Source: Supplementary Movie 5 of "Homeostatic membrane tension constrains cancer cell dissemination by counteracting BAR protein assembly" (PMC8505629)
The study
The authors examine how plasma membrane tension relates to the shape and movement of epithelial and cancer cells, using optical tweezers, gene knockdown, imaging in 2D and 3D, and mouse experiments.

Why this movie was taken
It belongs to the part on BAR proteins, a family that senses or generates membrane curvature. MDA-MB-231 cells, a metastatic human breast cancer line, were transfected with siRNA and embedded as single cells in a 3D type-I collagen matrix. Three panels side by side, labelled in the frames: left, si-Control (non-targeting siRNA); middle, si-MTSS1L (knockdown of the BAR protein MTSS1L, also called ABBA); right, si-Toca proteins (knockdown of the Toca family, which includes FBP17, CIP4 and Toca-1). Phase contrast, no fluorescent marker; cells lie at different depths, so some are out of focus. One frame every 6 min; the printed clock runs from 00:00 to 10:00 (hours:minutes). Played at 10 frames per second. Scale bar 20 µm.

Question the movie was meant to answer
What shapes do the cells take in the collagen, and how do they move over time, under each of the three treatments?

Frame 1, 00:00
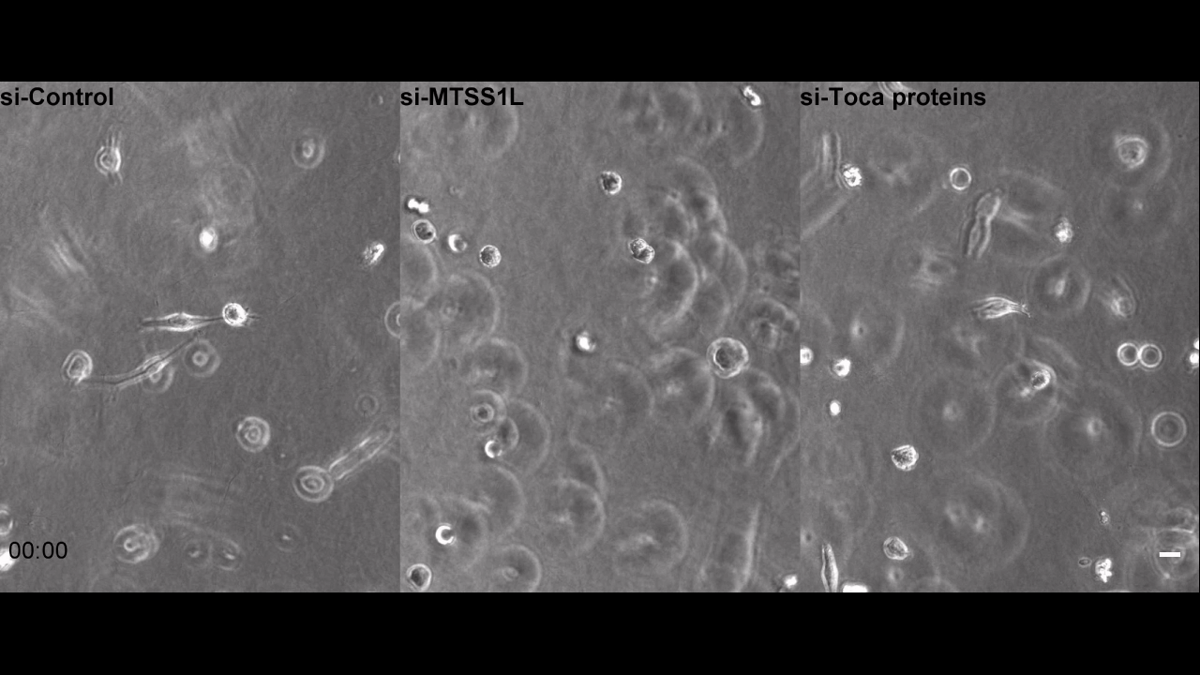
MDA-MB-231 cells, embedded singly in fibrillar collagen, must grip and squeeze through a mesh to move. In other work these cells typically migrate in a mesenchymal way: actin polymerisation pushes a protrusion along the fibres, integrins anchor it, surface proteases such as MT1-MMP widen tight pores, and actomyosin pulls the rear forward. Protrusion also requires the plasma membrane to bend. MTSS1L, an I-BAR protein, favours the outward-bulging curvature of protrusions, while the F-BAR Toca proteins bind inward-curved membrane and recruit N-WASP and WAVE to drive Arp2/3-dependent actin assembly. Because a taut membrane resists bending, these proteins could link membrane tension to motility. The knockdowns test whether cells can still elongate and travel without them.

At the start, control cells already include polarised ones: two spindles extend long, thin processes from a swollen cell body, and a rounded cell nearby bears short spikes. The MTSS1L-depleted cells in focus are nearly all round, without obvious protrusions. The Toca-depleted population is mixed, with a few elongated cells among round ones. Roundness alone is ambiguous, since unspread, amoeboid, mitotic and dying cells can all look this way, and many cells lie out of focus. A single frame cannot show who migrates.

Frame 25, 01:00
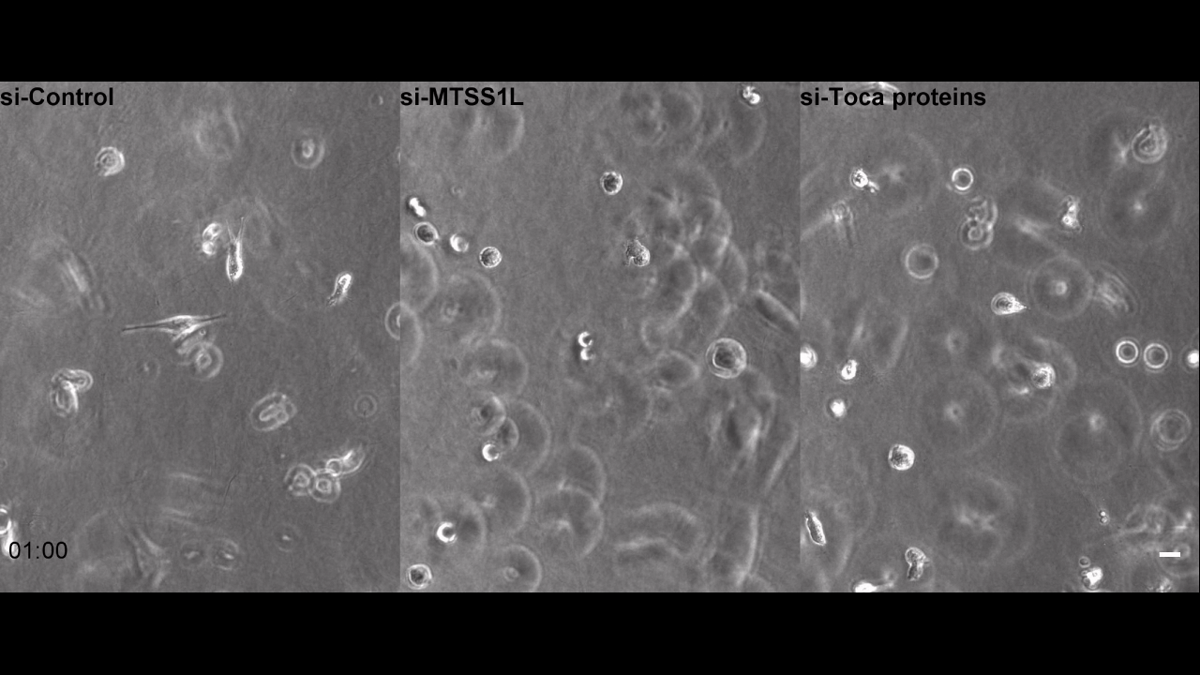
Control cells break symmetry and travel. The rounded, spiky cell beside the spindle sends a protrusion to one side within 20 minutes, lengthens behind it, and by one hour has moved about two cell diameters, with thin forked processes in front and a smooth, blunt rear. This fits protrusion and grip at the front with rear contraction, probably actomyosin-driven. Elongation does not guarantee travel, because the neighbouring spindle stays put while the long curved cell below it shortens. Two rounded control cells become paired bodies, probably divisions, so some roundness at the start was likely mitotic.

MTSS1L-depleted cells in focus mostly keep their shape and position. One member of a touching pair, already two bodies at the start, extends a thin process around 00:24 and then rounds again, as if the extension cannot be sustained; elsewhere a round cell becomes two bright bodies, either dividing or dying. Blurred elongated cells deeper in the gel show that the block is incomplete.

Toca-depleted cells remain active: one slender cell collapses into a teardrop with little advance, while another near the edge moves about a body length or more. A deeper form with two swellings, probably two cells end to end, shortens into two rounded bodies between 00:36 and 01:00. One hour is too short to rank the treatments.

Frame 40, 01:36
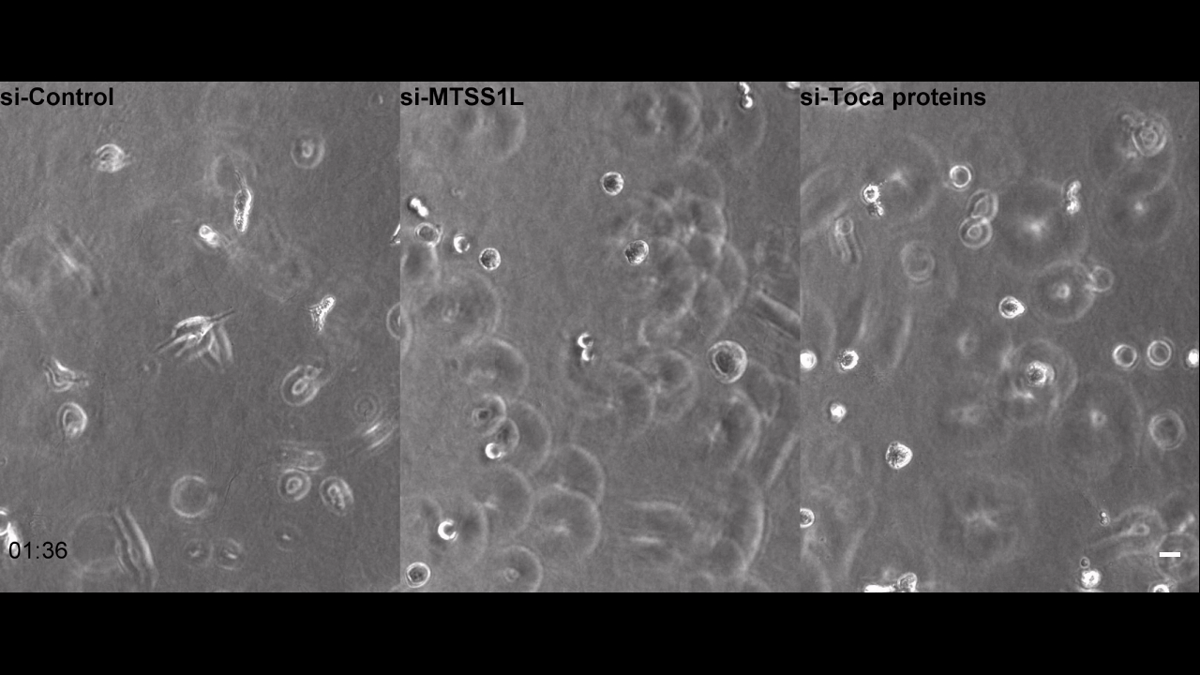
Control cells now show migration as a cycle. The forked cell first stretches along its leading process while its blunt rear slows, then shortens as the rear catches up, gaining roughly 40–50 µm in 36 minutes. This suggests that the front gains grip before the rear contracts. The stationary spindle abruptly loses most of one long process at about 01:20, probably because an adhesion released. The rounded cell beside it becomes slender, contributing to a fan of processes. Another cell advances behind a spiky, widening front. On the far side, two elongated cells that had drawn together and overlapped at about 01:00 part again by 01:30, one protrusive and one rounded. They were separate before they met, so this is an encounter, not a division.

One of the paired MTSS1L-depleted cells puts out a short, irregular protrusion by 01:12, then withdraws it by 01:36 without travelling. These cells can evidently start protrusions, so stabilisation may be what fails; most others stay round and in place.

Toca-depleted cells still extend: one lengthens around 01:20, then compacts about 20 µm on. Others round up, including a slender cell at the field edge, so most of this activity yields little net travel.

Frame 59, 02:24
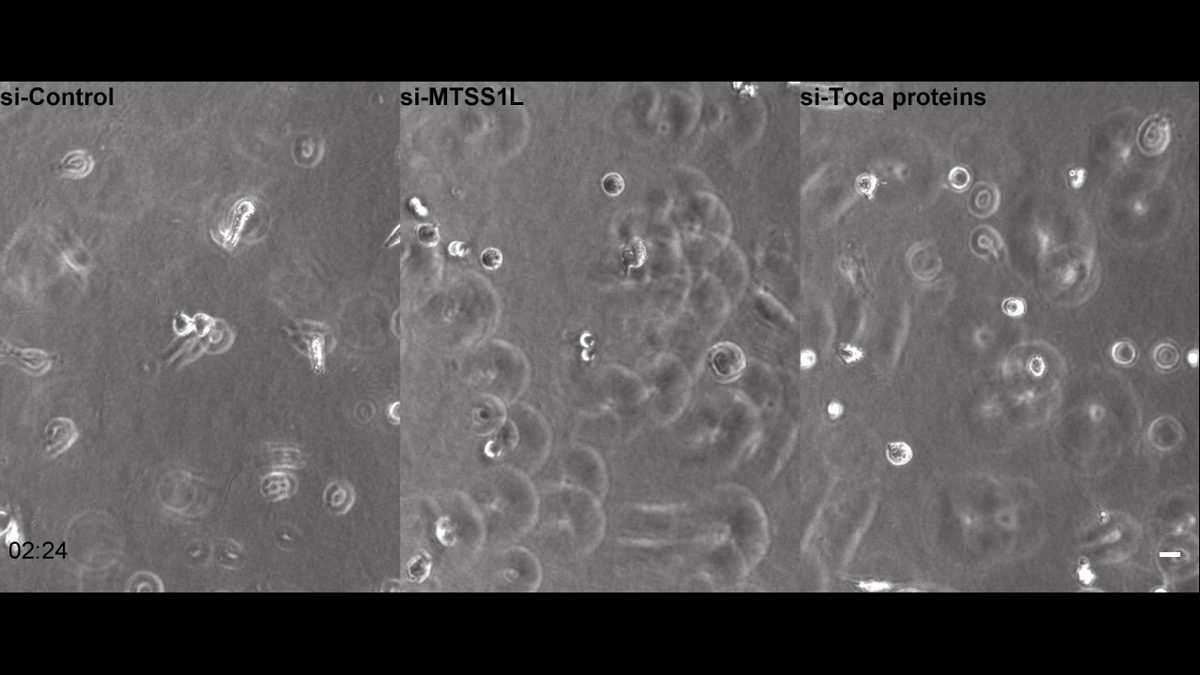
Division now explains part of the rounding in the control. The stationary spindle keeps its long processes until 01:48, is a bright, smooth oval by 02:00, and is two bodies by 02:24. This is most likely mitotic rounding, in which cells elsewhere weaken their adhesions and stiffen the cortex, followed by cytokinesis. Other control cells continue cycles of stretching and shortening, and one reverses. The forked cell compacts by 02:00, then pushes a spiky front out of its former rear and by 02:24 is heading back the way it came, so its polarity has flipped. Another draws out into a long, thin form by 01:48, holds it past 02:06, then compacts with its body displaced. The spiky-fronted cell advances roughly 35 µm, passing a cell at another depth.

The MTSS1L-depleted cells in focus hardly travel. The touching pair bulges irregularly by 02:24 without leaving its place, again suggesting protrusive activity that gains no grip.

Toca-depleted cells still remodel: one rounds near 02:00, then shows short, rough projections by 02:24, and paired bodies move slightly apart. Most focused cells stay compact and shift little, so short protrusions form more readily than sustained elongation here.

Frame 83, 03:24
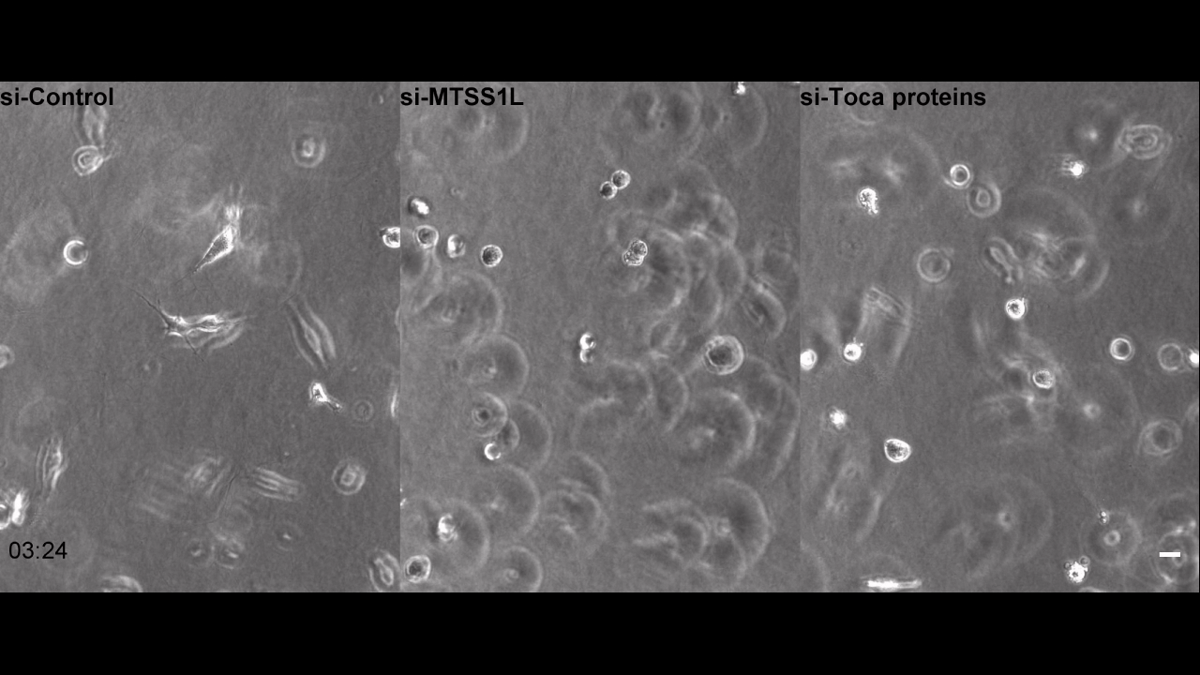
Control daughter cells regain polarity soon after division. The pair formed from the former spindle was two smooth bodies at 02:24, has spikes on one side by 02:42, and carries long, forked processes by 03:12, as expected if adhesion and actin-driven protrusion resume after mitosis. The reversed cell above compacts, then stretches out a tapering process by 02:54, while the spiky-fronted cell advances about another 40 µm. An elongated control cell rounds between 03:00 and 03:12, possibly to divide.

Two round MTSS1L-depleted cells become two bodies, one by 02:36 and one by 02:42, probably by division, so some roundness here was mitotic too and these cells were viable. Their daughters stay round and touching 40 minutes later, consistent with impaired protrusion, though the comparison is small. The bulging pair becomes compact again in place.

Toca-depleted cells in focus remain mostly compact: one withdraws its rough projections, another briefly tapers. Deeper in the gel, one of the two rounded bodies draws out to about 50 µm by 03:12 and moves away from its partner, so sustained elongation is still possible and the population stays mixed.

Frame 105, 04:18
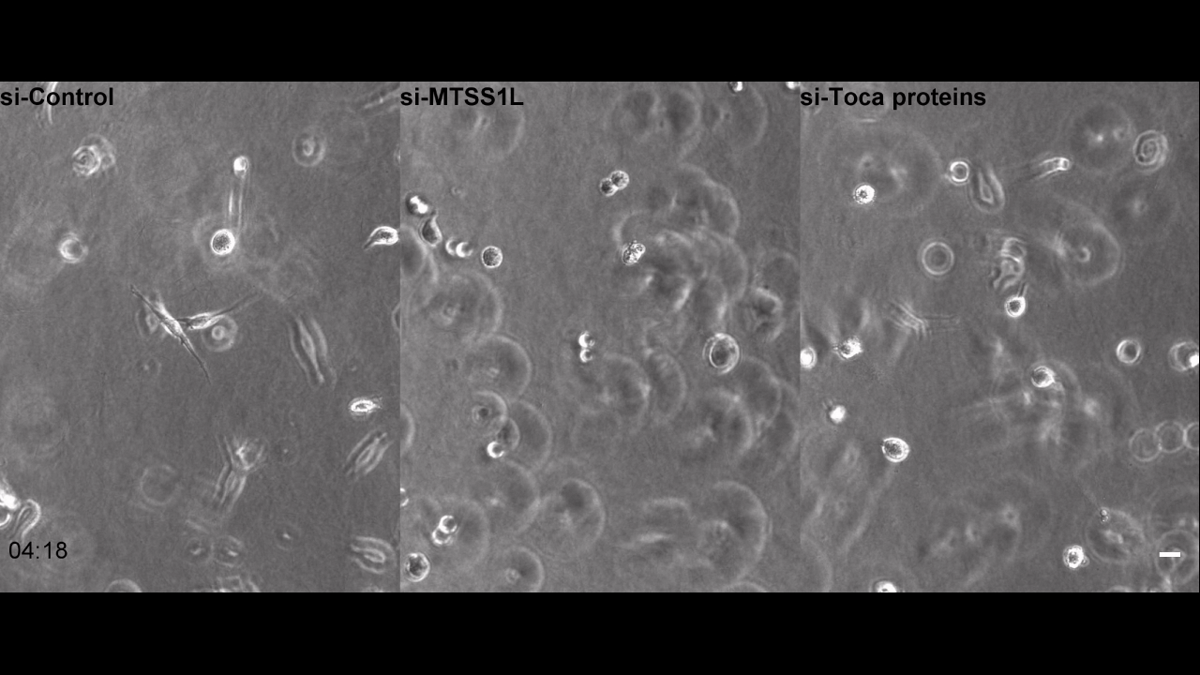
Division resets shape, and control cells rebuild long processes afterwards. The control daughters continue that recovery: one becomes a thin spindle roughly 110 µm from tip to tip, while its sister extends processes the other way. This probably reflects sustained actin-driven extension anchored to collagen. The cell above retracts its taper from 03:30 and is a smooth sphere by 04:00, probably entering mitosis, although it has not divided by 04:18. The spiky-fronted cell gains another 45 µm or so, still cycling between stretched and compact.

The MTSS1L-depleted daughters of both earlier divisions are still round and touching about 95 minutes after separating, strengthening the case for impaired repolarisation. Their bodies only turn about each other, and the older touching pair does the same, so a pair can look like one cell when its members overlap. A nearby cell tapers by 04:18, so shape change is not abolished.

One compact Toca-depleted cell elongates by 03:42 and keeps that form through 04:18, showing that sustained extension is possible. Another stretches at 03:30 but is compact again by 03:42, and the slender cell at the field edge also shortens.

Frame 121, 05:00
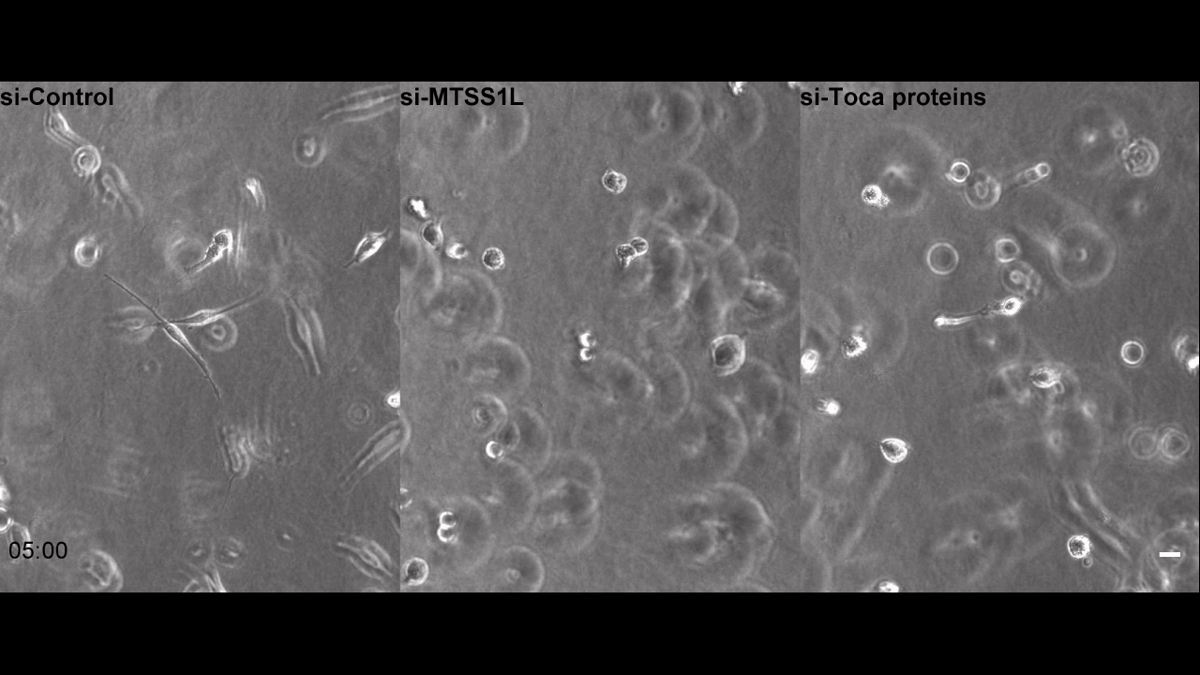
Cell division and repolarisation account for the largest changes in the control. The smooth sphere divides by 04:24, confirming that its rounding was mitotic. Its daughters stay paired at first, then one sends out a spike by 04:48 that is a clear process by 05:00, little more than half an hour after division. The older spindle-shaped daughter lengthens at both ends to about 165 µm, yet its body barely moves. Opposing grips on collagen probably balance, so there is extension without travel. The spiky-fronted cell keeps advancing, reaching the field edge.

In the MTSS1L-depleted gel, the old touching pair turns side-on and shows two clear round bodies again, while the daughters from 02:42 press together from 04:36 and by 05:00 nearly share one outline, either stacked in depth or tightly adhering. These pairs stay without long processes, supporting slow repolarisation. One large round cell turns angular by 05:00, so slight protrusion is still possible.

One slender Toca-depleted cell draws in its processes, re-extends toward a neighbour and touches or overlaps it by 05:00. Another elongated cell rounds up by 04:30, so elongation here remains possible but often brief.

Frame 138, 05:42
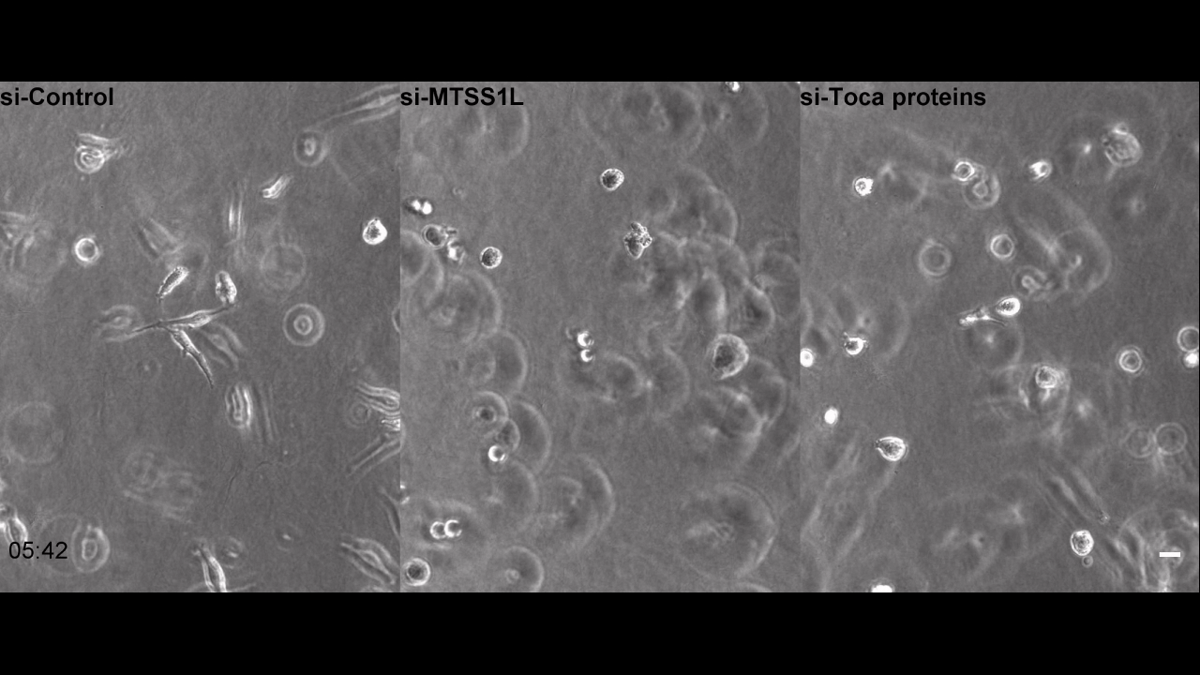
Control daughter cells regain traction and begin to disperse. The recently divided pair roughens by 05:06, draws into a long bent shape with arms at opposite ends by 05:18, and is two separate, elongated bodies by 05:42. Each daughter probably rebuilds its own adhesive front, so opposed pulling helps part them. The 165-µm spindle daughter loses its rear process first, from about 05:18, then shortens to roughly 75 µm while its far tip stays near the same place. This suggests unequal grip, with the rear yielding first, though its body has barely advanced. Another control spindle rounds within 6–12 minutes, and a deeper one rounds by 05:24; both may be entering mitosis, but neither divides here.

The old MTSS1L-depleted pair becomes irregular and lobed by 05:42, and another cell puts out thin processes from about 05:06, reaching roughly 30 µm at 05:36 without carrying the body along. Protrusion is therefore delayed or poorly anchored, not absent. The large angular cell rounds again, and another pair only rotates in place.

Toca-depleted elongation again proves transient: one dumbbell-shaped cell compacts by 05:24, and the slender cell and its apparent contact shorten toward a nearly stationary body.

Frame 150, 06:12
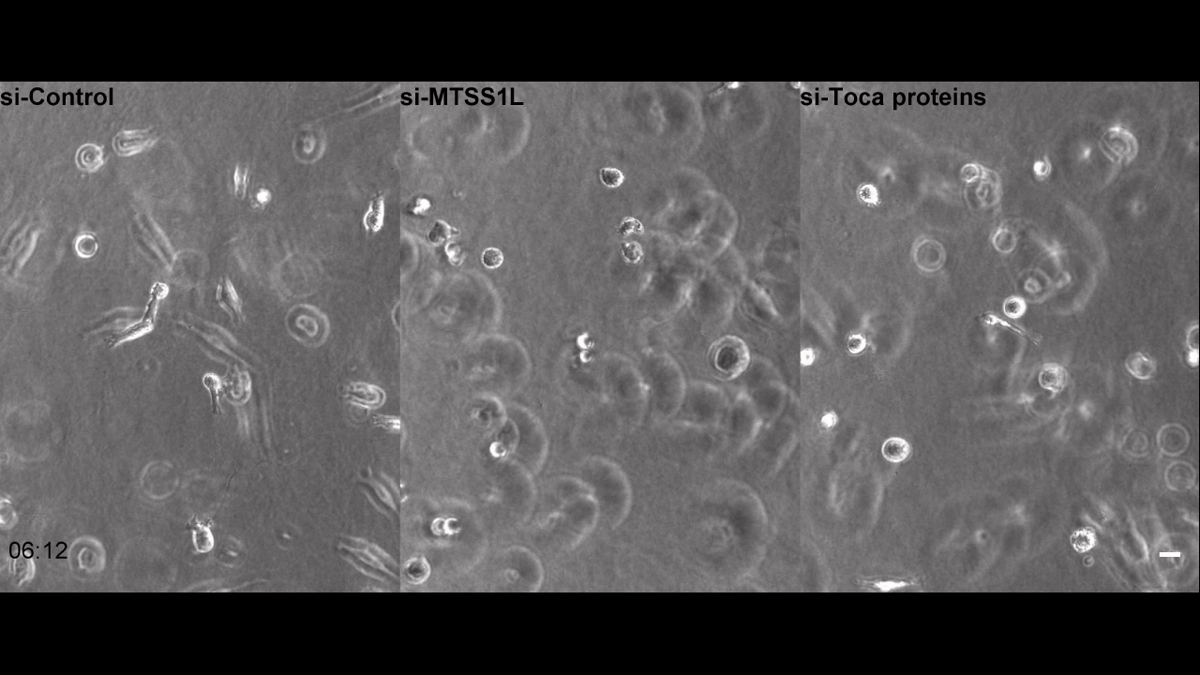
Control daughter cells now turn elongation into travel by releasing their rears. The former 165-µm spindle at last advances: its blunt rear moves about 50 µm and its thin tip roughly 30 µm. Its sister draws its rear in by about 60 µm within 24 minutes while its leading tip barely shifts, as expected if actomyosin contracts behind an anchored front. A younger daughter, from the other division, extends into the sister's path, and the two touch or overlap by 06:12. A deeper rounded control cell shows two daughters by 05:48, supporting mitotic rounding, but another round cell tapers again by 05:54 without dividing, so not all rounding is mitotic.

The lobed MTSS1L-depleted pair withdraws its irregular projections and becomes two compact bodies that have parted by only a cell diameter, so again protrusion is not sustained. The second protrusive cell keeps growing and shortening thin branches in place. Bright paired bodies elsewhere stay inert, and some may be dying.

Toca-depleted cells remain changeable: the slender cell extends a thin process past its neighbour, which has changed from a teardrop to a smooth sphere by 06:00, possibly to divide, while an angular cell rounds up without travelling.

